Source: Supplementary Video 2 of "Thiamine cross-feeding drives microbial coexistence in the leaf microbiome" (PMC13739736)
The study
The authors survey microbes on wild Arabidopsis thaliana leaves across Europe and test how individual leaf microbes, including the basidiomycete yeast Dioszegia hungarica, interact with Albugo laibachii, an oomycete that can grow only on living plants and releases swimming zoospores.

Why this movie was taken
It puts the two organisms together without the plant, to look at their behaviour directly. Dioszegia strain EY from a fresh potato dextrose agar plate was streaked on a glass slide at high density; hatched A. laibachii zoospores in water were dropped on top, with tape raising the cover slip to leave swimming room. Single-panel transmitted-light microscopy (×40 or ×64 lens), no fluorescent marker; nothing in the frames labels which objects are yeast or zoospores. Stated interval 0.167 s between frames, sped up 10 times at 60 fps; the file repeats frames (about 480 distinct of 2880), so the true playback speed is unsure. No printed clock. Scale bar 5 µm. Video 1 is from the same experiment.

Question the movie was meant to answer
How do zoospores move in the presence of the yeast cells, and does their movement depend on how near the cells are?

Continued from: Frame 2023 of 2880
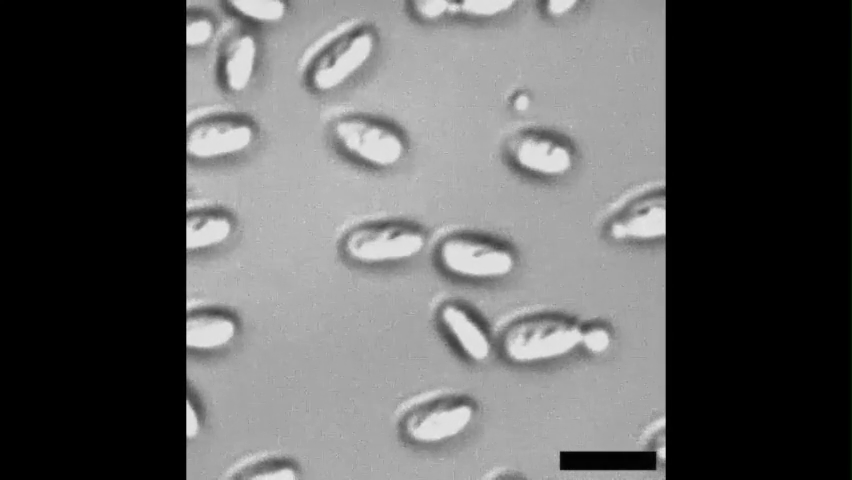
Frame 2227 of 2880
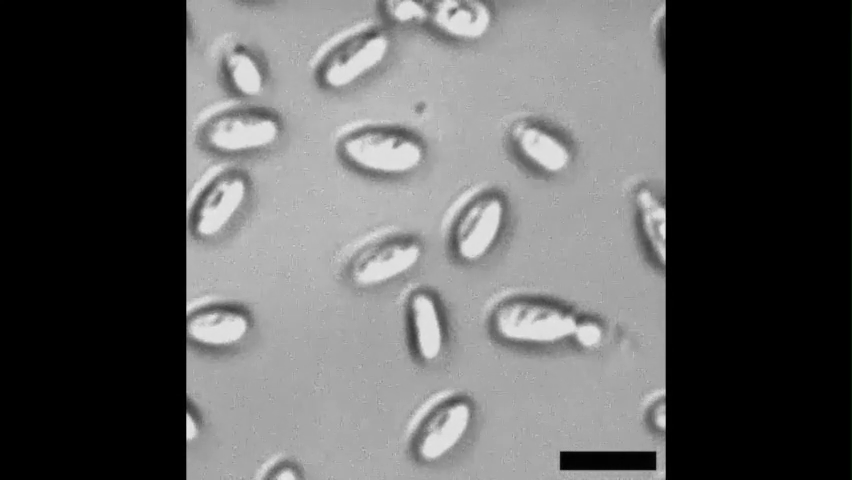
The small body makes another brief contact with the upper right-hand yeast and then wanders off; diffusion still accounts for both. Over about 5.7 s, allowing for repeated frames, it meets that cell's tip about 2 s in, partly because the yeast turns toward it. It leaves within the next second, moves away, doubles partly back, then makes its longest step, about 2.3 µm per 0.95 s, in open water. The diffusion coefficient stays near 0.65 µm²/s, and the 5 µm net displacement is within Brownian range, so it needn't mean escape. A fainter body near the budding mother's daughter drifts about 1–2 µm toward her and blurs, probably with depth, too briefly to suggest attraction.

The slender yeast stays against the mother's blunt end for a little over a second, leaves her, and then meets the central right-hand cell tip to tip for about 1.7 s, pivoting before it parts from that one too. Trading one partner for another fits chance collision. The central right-hand cell turns roughly 70° one way, while the right-edge yeast swings even further in the opposite sense, again against uniform shear. The daughter stays joined, unlike these chance contacts.

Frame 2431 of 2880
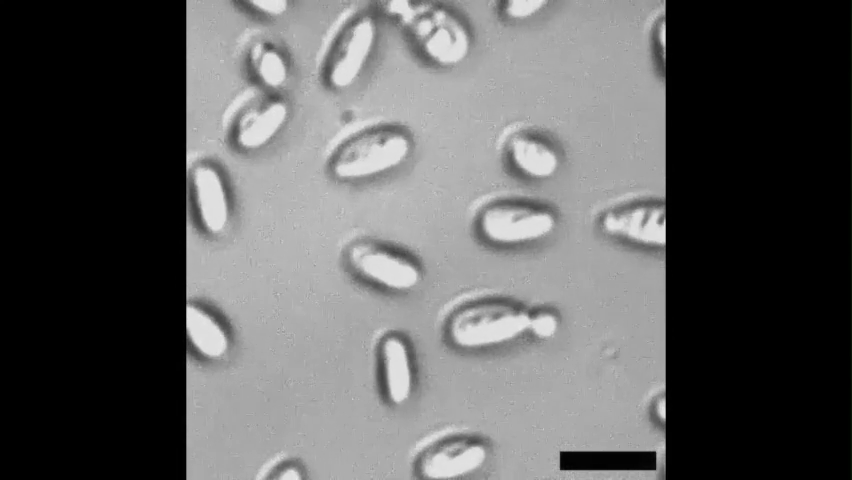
The small body passes close to the upper central yeast without being captured, and diffusion still explains its path. Over about 5.7 s (allowing for repeated frames) it is lost for nearly 2 s near that cell, probably at another depth, and reappears by its left tip. It then steps about 2.1 µm away, 1.3 µm back and 1.8 µm along the flank, each in about 0.95 s. These visible steps give roughly 0.8 µm²/s, too few to differ from earlier values. Near the budding daughter, the fainter body comes almost to her surface, blurs, and probably reappears more than 3 µm off, so her surface doesn't visibly hold it either.

The upper right-hand yeast meets the central right-hand cell tip to tip for roughly 2 s, pivots and tilts end-on, then parts: another loose encounter. The mother, daughter still joined, drifts about 2.3 µm one way while that central cell moves a similar distance the other, arguing against shared flow.

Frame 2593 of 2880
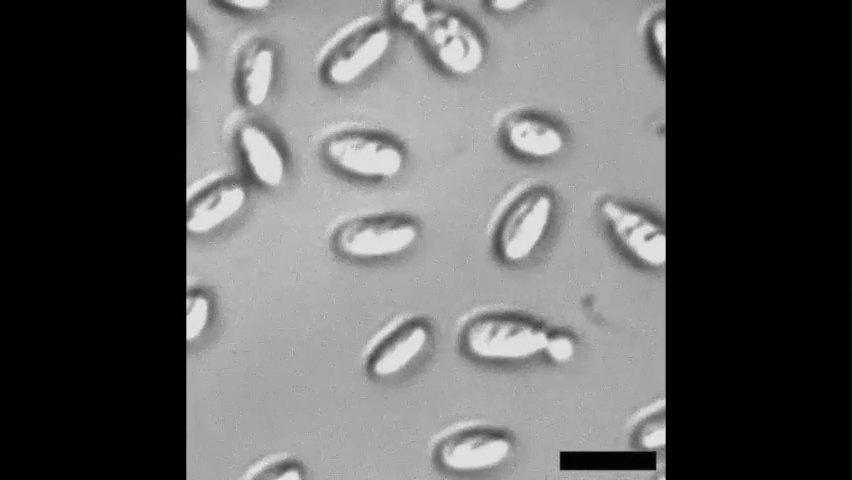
The body near the budding daughter now shows its most persistent run, which could hint at feeble motility, although diffusion still suffices. Over about 4.5 s, allowing for repeated frames, it first moves away from her, then makes four steps of 0.8–1.7 µm per 0.75 s in roughly one sense, gaining about 4 µm. It ends within 2–3 µm of her without touching. Its diffusion coefficient stays near 0.5 µm²/s. It also changes outline: first a compact dark dot, later two joined dots, a straight streak or a dot with a curved tail, about 1.5–2.5 µm long. A thin object turning end-on and side-on would do this; a bacterium, paired bacteria or debris could look so, and calling the tail a flagellum would be a guess.

The body by the upper central yeast wanders within about 2 µm, reversing, then is lost.

Yeast contacts remain loose. The upper-left pair stays nearly end to end for about 2 s while both turn. The slender yeast returns to the mother's blunt end, touching or nearly touching it for about half a second, and withdraws. The central right-hand cell turns some 60–70°, large but possible for thermal rotation.

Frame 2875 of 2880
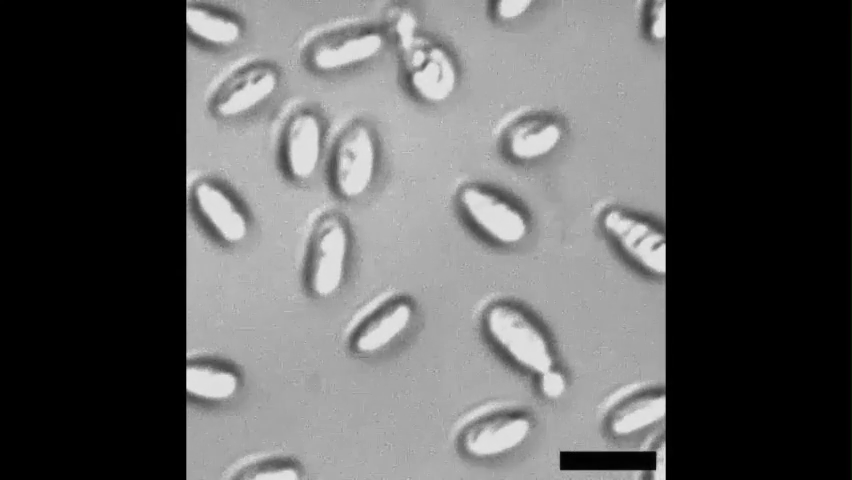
By the end of this record, about 80 s if the repeated frames are discounted, the small bodies still show no clear distance-dependent response to yeast, although two linger at yeast tips in these last 8 s or so. One comes in from the right edge, reaches the upper right-hand yeast's tip and stays at or beside it for about 2.5 s, partly hidden, shifting round to the cell's underside before it moves off and fades. Another taps the upper central yeast's flank and tip several times over nearly 3 s, leaving between touches. Weak adhesion or attraction could produce this, but a diffusing body near a surface also returns often.

The elongated body near the budding daughter comes within about 1–1.5 µm of her, turns back and shifts only 1.4 µm net in about 5 s, weakening my hint of motility. It appears in turn as a dot with a curved tail, an open V about 3 µm along its length, a rod and a single dot, so one thin, bent or flexible object turning in depth is likelier than two nearby particles.

The upper-left yeast separates from one neighbour while touching another for about 2.6 s, then parts from it too. Both daughters stay joined. No ordinary zoospore swimming is evident, so a true zoospore response remains untested if these bodies aren't zoospores.

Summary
*Dioszegia* is a walled, non-motile yeast, so thermal motion, with perhaps weak local drift, moves its suspended cells. *Albugo* zoospores should swim with flagella, but this movie shows no recognisable zoospore swimming. Over about 80 s (repeated frames discounted), yeasts wander, rotate and tilt, often in opposite senses. Their turning, about 0.035 rad²/s, is close to what water gives cells this size on that clock. They meet and part without building clumps. A slender yeast touches a budding mother at about 6–9 s, pivots beside her from about 20 s, slides along her by 41 s and is clear of her by about 46 s. It meets her again from about 52 to 58 s and nears her once more at about 70 s. Her daughter stays joined throughout.

The round bodies between yeasts, about 0.8 µm across, move as passive particles that size would. The best-tracked one spreads at about 0.5 µm²/s, its mean-square displacement growing in proportion to time over seconds, with successive steps uncorrelated; that pattern is passive whatever the true clock. The bodies meet yeasts, linger and leave, and often fade, probably with depth. Thin elongated bodies also appear; one advances about 4 µm near 70 s, then turns back. No sign of yeast damage appears, although viability wasn't measured.

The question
The movie gives a partial, negative answer about the small bodies, and none about identified swimming zoospores. The tracked body's steps are alike at every gap from yeast (about 0.49–0.54 µm per 0.14 s), with no clear drift toward the nearest cell. It slows somewhat between two yeast tips around frames 726–841, as a narrow gap or weak sticking might cause, but moves on. Frames 1789–2227 show repeated departures and returns at one yeast. Near the end one body stays at a yeast tip for about 2.5 s and another taps a second yeast repeatedly; diffusion could produce both. Few tracks, hidden depth and moving yeasts could conceal a weak effect. The authors evidently take such bodies as zoospores, since companion recordings described as one zoospore with one or three yeasts show the same kind of body. Yet they look far too small and slow: *Phytophthora* zoospores are about 9 by 5 µm and can exceed 100 µm/s (PMC9068220). Without an identity marker and a yeast-free control, neither inhibition nor indifference can be inferred.

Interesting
1. Yeasts repeatedly touch without clumping, and the slender cell slides along the mother, leaves, pairs briefly with another cell and later returns. Their surfaces may bear a hydrated coat that limits adhesion. The loose contacts are well supported; the coat is a guess. India ink, wall-polysaccharide stains and contact durations at different salt concentrations could test it.

2. Thin bodies about 2–3 µm long appear twice: a rod that curves in the first 9 s, and a body near the daughter that looks like a dot with a tail, a V, a rod or a dot (frames 2541–2801). Each could be a bacterium, debris, or a detached piece of filament. I am fairly sure they are elongated and bent at times, but not of identity or motility. DNA and membrane stains, an *Albugo*-specific probe, and tracking beside killed bacteria and inert beads would help.

3. Yeast interiors differ: slender cells look nearly uniform, while others contain dark inclusions or bands (frames 1483 and 2875). Vacuoles, lipid bodies or physiological state could explain this, but tilt and focus also alter contrast, so confidence is low. Vacuole, lipid and viability dyes with z-stacks would separate these explanations.

